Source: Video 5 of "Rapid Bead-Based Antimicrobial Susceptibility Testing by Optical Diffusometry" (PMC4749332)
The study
The authors attach Pseudomonas aeruginosa (ATCC 27853, a motile bacterium) to antibody-coated beads and measure the beads' Brownian motion by image cross-correlation, to test whether it can report the response to an antibiotic.

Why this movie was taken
It shows the susceptibility test itself. Fluorescent 2 µm polystyrene beads carrying anti-P. aeruginosa antibody, with live bacteria at a 1:1 ratio, were incubated in tryptic soy broth with 0 or 2 µg/mL gentamicin (a protein synthesis inhibitor) at 37 °C with 800 rpm shaking for 2 h. The fluorescent marker is in the beads; no bacterial label is described. Drops (about 0.5 µl) were imaged between slide and cover glass, focused mid-gap, with a 20× objective. The methods give 10 frames per second for 20 s per recording. Frames are greyscale, one field at a time; the first is labelled "0 min" and the last "Gentamicin 120 min". The movie appears to join separate recordings, probably including an untreated one (order unsure), so it is not a continuous 2 h time-lapse. No scale bar is visible in these two frames; playback speed is not stated.

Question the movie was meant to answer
Does the beads' random motion differ between the start and 2 h of incubation, and between samples with and without gentamicin?

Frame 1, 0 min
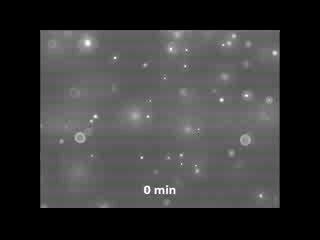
The working unit here is a bead-bacterium pair: a 2 µm fluorescent bead whose antibodies can capture *Pseudomonas aeruginosa*, a rod of roughly similar length driven by a polar flagellum. Water molecules jostle every bead, and the resulting diffusion falls as its effective size or the medium's viscosity rises. Captured cells can therefore change bead motion in two opposing ways: added bulk and drag slow it, while a beating flagellum can push the bead and make it wander more than heat alone would allow. In rich broth at 37 °C, untreated cells should grow and divide, adding to either effect. Gentamicin binds the 30S ribosomal subunit, causing mistranslation and killing susceptible cells, so it should limit growth and eventually silence motility. The test asks whether bead motion reports that difference after 2 h.

At 0 min the beads are mostly dispersed, with separate sharp points and only a few close neighbours, so there is no sign of extensive clumping. Blurred discs and rings are probably beads above or below the focal plane, not swollen particles or cells. The bacteria are unlabelled, so this frame cannot show how many beads carry one, and a still image cannot reveal diffusion; it gives only the starting arrangement.

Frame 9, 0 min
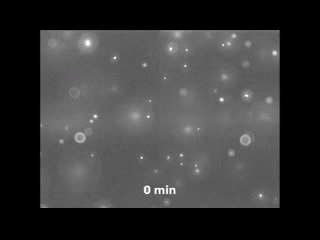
The beads hold essentially the same arrangement over these few frames, with shifts too small to separate from image noise. This is what slow thermal motion predicts: a 2 µm sphere in watery broth at room temperature diffuses at roughly 0.2 µm²/s, so if these frames span less than a second of recording, each bead should wander only about half a micrometre along each axis. Close neighbours also keep their spacing, so any shared drift is too slow to show, and no bead visibly joins or leaves another.

No bead is visibly being carried along, but so short a stretch cannot exclude flagellar pushing. Free *P. aeruginosa* commonly swims at tens of micrometres per second, yet a bead adds so much drag that a bead carrying one live cell in a companion movie of this study loops at only a few micrometres per second. That would give about one bead diameter of motion here. With the bacteria unlabelled, bare beads, beads with poorly oriented cells and weakly driven beads cannot yet be told apart. The sharper spots and rings reflect clearing compression, not beads changing depth.

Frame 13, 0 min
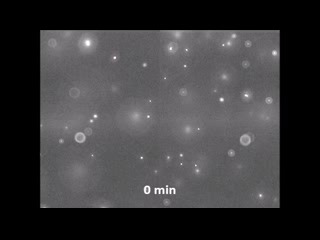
The bead suspension shows no visible change over this interval: the beads remain dispersed, and their displacements stay within the flicker between frames. Beads above and below focus also keep the same ring sizes, so none has risen or sunk appreciably. Polystyrene is only slightly denser than broth, and a 2 µm bead should settle at only about 0.1 µm per second, so gravity should matter little during a short recording.

The two bright neighbours beside the large ring hold their spacing, but a captured bacterium cannot be what holds them. Their centres lie about 16 µm apart, by the scale that bare-bead diffusion implies, whereas two 2 µm beads joined by one rod of a few micrometres would sit within about 5 µm. They are separate beads that have simply had too little time to diffuse. Nothing here shows flagellar propulsion, and a stretch this short is no thermal baseline either: that needs steps gathered over seconds.

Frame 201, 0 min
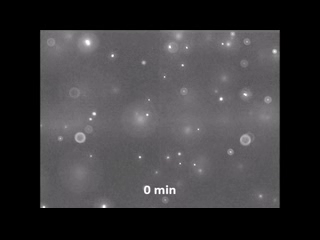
The bead suspension is now being carried by a slow flow in the drop, with thermal wandering on top. Most in-focus beads shift gradually the same way, up and to the left, while several heavily blurred beads creep in the opposite direction. Since blur reflects depth, layers of broth are probably sliding past one another, as leakage, evaporation or warming could cause. The two bright large rings and the fainter isolated ring stay put, so those beads are probably stuck to a glass surface. The flow is slow, a few tenths of a micrometre per second for a typical bead, and builds up steadily, so the earlier stretches were simply too short to show it.

Random motion shows in how beads depart from this drift: neighbours move by unequal amounts. The large central haze also separates into two overlapping, out-of-focus sources, probably beads at different depths rather than a dividing cell. Shared flow is not propulsion, and no bead makes a distinct run that would implicate a flagellum. Diffusion must be judged from the scatter around the drift.

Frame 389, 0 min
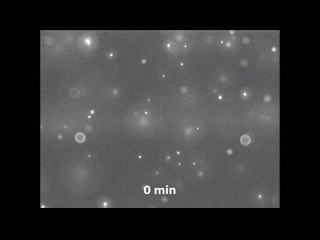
The broth in the drop keeps shearing, and the beads now outline how flow changes with depth. Most sharp beads and many small ringed ones continue up and to the left, several hazy beads move down or rightward, and the largest rings stay still. In such optics, rings and hazes often mark opposite sides of focus, so this is probably a recirculating flow: broth moving one way at one depth returns at another, and slows to zero at the glass.

Thermal motion remains visible on top: in the lower cluster one sharp bead ends almost where it began, while similarly focused neighbours shift by unequal amounts. Near the top, a sharp bead separates from the ring it overlapped, which stays behind, so that pair was never bridged by a bacterium. The close pair left of centre travels together, but across a gap far wider than a bacterium, so shared flow must be carrying both. No bead makes a run that would indicate flagellar towing.

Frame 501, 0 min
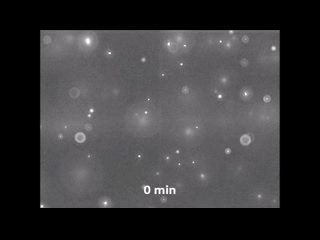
The bead suspension still combines slow flow with thermal wandering, and the random part now stands out more. Many sharp beads creep up and to the left, the hazy bead beside the lower cluster moves down and right, and the largest rings stay fixed, consistent with attachment to glass. Within that cluster, one sharp bead barely moves while its equally sharp neighbour to the right shifts up-left, so diffusion probably accounts for much of the difference.

Depth alone does not sort the directions as neatly as I suggested: some similarly sized ringed beads move right while others move left or up, which weakens the simple recirculation picture. Thermal steps or sideways variation in flow could explain this.

The close pair on the left stays together because one current carries both. With drift removed, the beads at 0 min diffuse at roughly 80% of the rate of the bare beads in a companion movie, a gap within the error, so few can be carrying much extra bulk. No bead runs or circles, so nothing requires flagellar propulsion; the motion fits a thermal baseline with drift to subtract.

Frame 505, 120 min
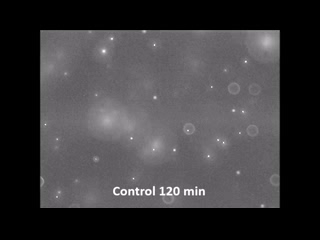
The movie now switches to the untreated sample after 2 h, so these are different beads in a fresh drop, and their positions cannot be traced back to 0 min. Without gentamicin, ribosomes keep making protein, and *P. aeruginosa* in warm rich broth typically doubles about every half hour. After any lag, each bead could share the broth with perhaps ten or more cells instead of one. More captured cells would add drag, while their flagella could push the beads.

The beads remain mostly dispersed, with a few close pairs but no large clumps, so bacterial growth has not visibly cross-linked them into aggregates. Bridging may be rare, or shaking may break it up. Several faint rings share nearly one size, so those beads probably lie at a common depth, perhaps against one glass surface, where drag is higher. The cells are unlabelled, and this single frame cannot show whether diffusion has changed; the following frames must.

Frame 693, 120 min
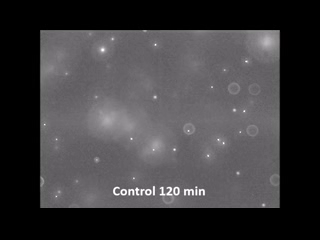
One untreated bead is being driven, while its neighbours simply diffuse. The bright haloed bead first loops irregularly, then runs about two and a half counterclockwise turns in the second half of the interval, in circles of roughly 1.5 µm radius at about 4 µm/s. Thermal steps have no memory of direction, so they should not build repeated turns of one sense, and no neighbour circles, so a local eddy is unlikely. The best explanation is a captured *P. aeruginosa* still turning its flagellum: an off-centre push bends the bead's path into loops. In a companion movie, a bead carrying one live cell also travels in wide loops. Here the cell itself is unseen.

The other beads show little shared flow, stepping slightly in different directions, and the faint rings stay fixed, supporting my guess that those beads touch glass. A sharp bead shifts slightly inside one fixed ring, so it probably overlaps it at another depth. The dim bead above the large haze creeps steadily downward by several times the typical step; weak pushing, local flow or a run of thermal steps could each do this. The upper right pair shifts together, but the beads are some 25 µm apart, too far for a cell to bridge.

Slower diffusion cannot be judged by eye; it needs drift-corrected steps.

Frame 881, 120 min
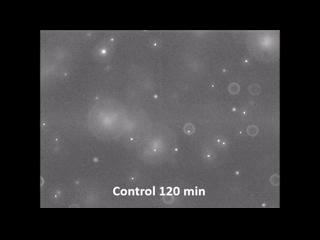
The driven bead reverses its sense of rotation. The bright haloed bead, which had been circling counterclockwise, loops irregularly for a few seconds and then turns steadily clockwise, nearly two full turns by the end at about 2 s each, as its centre drifts down and to the right. A flagellar motor that switches direction would do this: *P. aeruginosa* swims by runs and reversals (PMC12310765), and reversing the thrust on a tethered cell should also alter how it swings the bead. Thermal motion could reverse a single step but should not keep a circle going.

The remaining beads keep diffusing, each on its own course. Of the two neighbours below the fixed rings on the right, one drops while the other edges upward, as expected of separate beads. The dim bead above the large haze still edges down, but now no further than several others, which weakens the case for pushing there. The sharp bead right of the lower haze steps rightward, and the bead within that haze also moves right, so a weak local flow is possible.

The rings remain fixed, as expected for beads held on glass. No new clumping appears, so two hours of probable growth leaves its clearest sign in one motile bead.

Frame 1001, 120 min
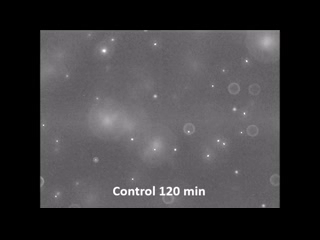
The driven bead keeps circling while the rest diffuse. The bright haloed bead makes about two more clockwise turns, each lasting roughly 2 s, with the same radius and speed as before, so whatever pushes it still has energy to spend two hours into incubation without drug. That fits a live captured *P. aeruginosa* powering its flagellum from its proton gradient, and it means motility has not been lost throughout this drop.

Elsewhere the steps still look thermal. The sharp bead right of the lower haze, which had been stepping right, now moves back left, while the bead over that haze moves mostly up, which weakens my suggestion of a sustained local flow there. The dim bead above the large haze moves no more than its neighbours, so any push it felt did not persist. Apart from the circling bead, the largest shift belongs to a dim bead at the upper left, which creeps down and right, mostly in the second half; several other left-side beads also sink slightly in the image plane, so a patchy weak flow is likely.

No beads visibly aggregate. With drift removed, the untreated beads as a group diffuse at about three quarters of the 0 min rate, the direction that extra drag predicts, but the spread between beads is wide enough that the difference is not secure.

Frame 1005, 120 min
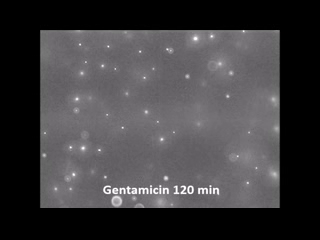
The movie now switches to the gentamicin-treated sample at 2 h, a separate drop whose beads cannot be matched to the control's. In treated *P. aeruginosa*, the drug crosses the inner membrane using the cell's own proton gradient, then makes ribosomes misread mRNA. The faulty proteins can damage membranes and let in more drug, though how this kills is still debated (PMC9646598). The expected inhibitory concentration for this quality-control strain is about 0.5-2 µg/mL, and the same group later saw 2 µg/mL strongly suppress growth of *P. aeruginosa* cultured with *Staphylococcus aureus* (PMC5389350), so this dose should stop or strongly slow growth. Loss of the proton gradient would also stop the flagella, but killed cells could stay bound and still add drag.

The beads remain dispersed, with more sharp points than in the control field. That probably reflects loading and sampling depth, since gentamicin does not multiply beads. A sharp bead seems to touch a ringed one near the top, but only their blurred images meet: the centres are about 8 µm apart and at different depths, too far for contact or a one-cell bridge. Bead positions barely change across the first treated frames, so a drug effect on diffusion cannot yet be judged.

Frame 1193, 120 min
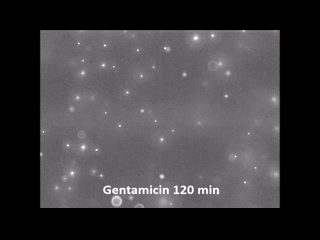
The broth around the treated beads is flowing and shearing, so most of the motion here is shared transport, not cell activity. Sharp beads creep up and to the left throughout, small ringed beads go furthest left, and hazy ones stay put or edge right. The large rings stay fixed, probably on glass. This sorting by apparent depth is cleaner than at 0 min and makes layered, perhaps recirculating, flow more likely again.

Thermal motion shows in the unequal steps of similarly focused neighbours, and one blurred bead left of centre sharpens as it nears the focal plane. Another bead moves left and uncovers a faint haze, so two beads had overlapped at different depths. The close pair near the top moves almost together, but its centres stay about 8 µm apart, so shared flow at nearby depths is carrying two separate beads.

No bead runs on its own or circles as the haloed bead did without drug. That fits silenced flagella, but only one untreated bead circled, so its absence here could be chance. Uneven flow could also mimic faster diffusion, so uncorrected motion should not be credited to gentamicin.

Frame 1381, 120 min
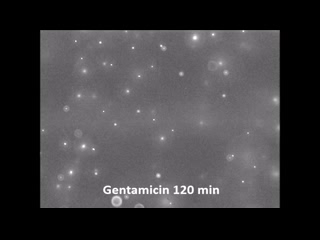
The broth around the treated beads is still recirculating, and its speed now varies clearly with apparent depth. Sharp beads creep up and to the left, most small ringed beads move further left, and hazy beads edge right. A larger faint ring above the bright bead at lower left also moves left, but less than the small rings, so not every large ring is stuck to glass; the largest ones remain fixed. This fits liquid that slows toward zero at the wall.

Shear also explains the meeting near the lower left cluster: a sharp bead moves left as a hazy neighbour moves right, until they overlap. Their different focus argues against capture or a bacterial bridge. The close pair near the top travels together but changes its relative orientation slightly, as two unlinked beads would when diffusing in layers that flow at nearly the same speed.

No bead dashes or circles. Circling like that of the untreated bead would still show on top of this flow, so its absence is weak support for lost motility under gentamicin; the quieter effect on random steps is hidden by the directed flow and has to be extracted from it.

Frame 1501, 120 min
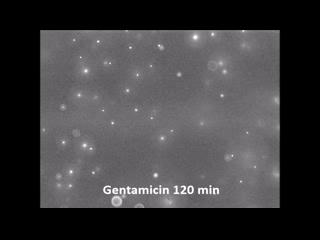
The broth around the treated beads keeps shearing in layers, and a crossing in the lower-left cluster now completes. The sharp bead that overlapped a hazy neighbour has moved on left while the hazy one moves right, leaving a clear gap. They passed at different depths, so neither surface antibody nor a captured *P. aeruginosa* held them together. Similarly, the ringed bead at lower right slides away from a sharp bead that hardly moves.

The close pair near the top again travels together, one member sharp and the other ringed. Its persistence is not evidence of a bridge: the centres have stayed about 8 µm apart, beyond the reach of a single rod, and beads at neighbouring depths in one current part slowly.

A hazy bead at upper left brightens as it drifts right, probably moving toward focus. Some sharp beads barely move, and a few step right, as thermal motion or uneven flow would produce. No bead dashes or circles. Once drift is removed, these beads diffuse at about 90% of the 0 min rate and somewhat above the control, the order expected if gentamicin limits growth, but the uncertainties overlap, so growth cannot be read from this drop alone.

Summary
Each 2 µm bead carries antibody that can capture *P. aeruginosa*. A captured cell adds drag, slowing diffusion, while a beating flagellum can push the bead. Without drug, cells should multiply and strengthen both effects; gentamicin disrupts their protein synthesis and should limit growth and eventually motility. The bacteria are unlabelled, so capture, division and death are all inferred.

At 0 min, a slow shearing flow carried dispersed beads with thermal wandering on top, while a few ringed beads stayed fixed, probably on glass. In the control at 120 min, a separate drop, most free beads took small steps with little shared drift, but one bright haloed bead circled repeatedly: about two and a half turns counterclockwise, then about four clockwise at roughly 2 s each, with a radius near 1.5 µm. In the gentamicin sample, another drop, layered flow carried sharp and small ringed beads one way and hazy beads the other, and no bead circled. No recording showed extensive clumping.

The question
The movie answers this only partly. Total motion differs: control beads stay near their positions, whereas beads at 0 min and with gentamicin travel further, but most of that is directed flow. With drift removed, diffusion relative to 0 min is about 0.76 in the control and 0.93 with gentamicin. That is the expected order, but the uncertainties overlap, so one field of each cannot establish it. The same analysis on a companion movie gives beads with ten dead bacteria about 0.70 of the bare-bead value, so it can respond to a load of this kind. The same group later reported falls to about 40% without drug and 85% with 2 µg/mL gentamicin in a mixed culture (PMC5389350), much larger than here. Shear can broaden a cross-correlation peak and mimic faster diffusion, while a driven bead raises the control's apparent motion. A clear answer needs drift-corrected steps, matched depths and replicate drops.

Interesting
1. One untreated bead circles and reverses its sense of rotation. A captured live cell whose flagellar motor switches direction would explain both, and a bead with one live cell in a companion movie also loops. Confidence that the motion is driven is high; that a bound flagellum drives it is moderate, because the cell is unseen. Label cells and flagella, and compare with a non-motile mutant.

2. Only one bead is clearly driven, and none with gentamicin. In the companion movie, beads with two or three live cells moved little more than a bare bead, so captured cells may often be badly oriented or oppose one another. Confidence is low that gentamicin explains the absence, since one circling bead is a small sample. Count circling beads across many fields against time in drug.

3. The control shows about eight similar fixed rings, against four or five at 0 min and about four with gentamicin. Growing cells might tether beads to glass through pili, flagella or matrix. Confidence is low, because sampling or focus could explain it. Count stuck beads across depth in replicate drops, with pilus or flagellar mutants and cell-free beads.

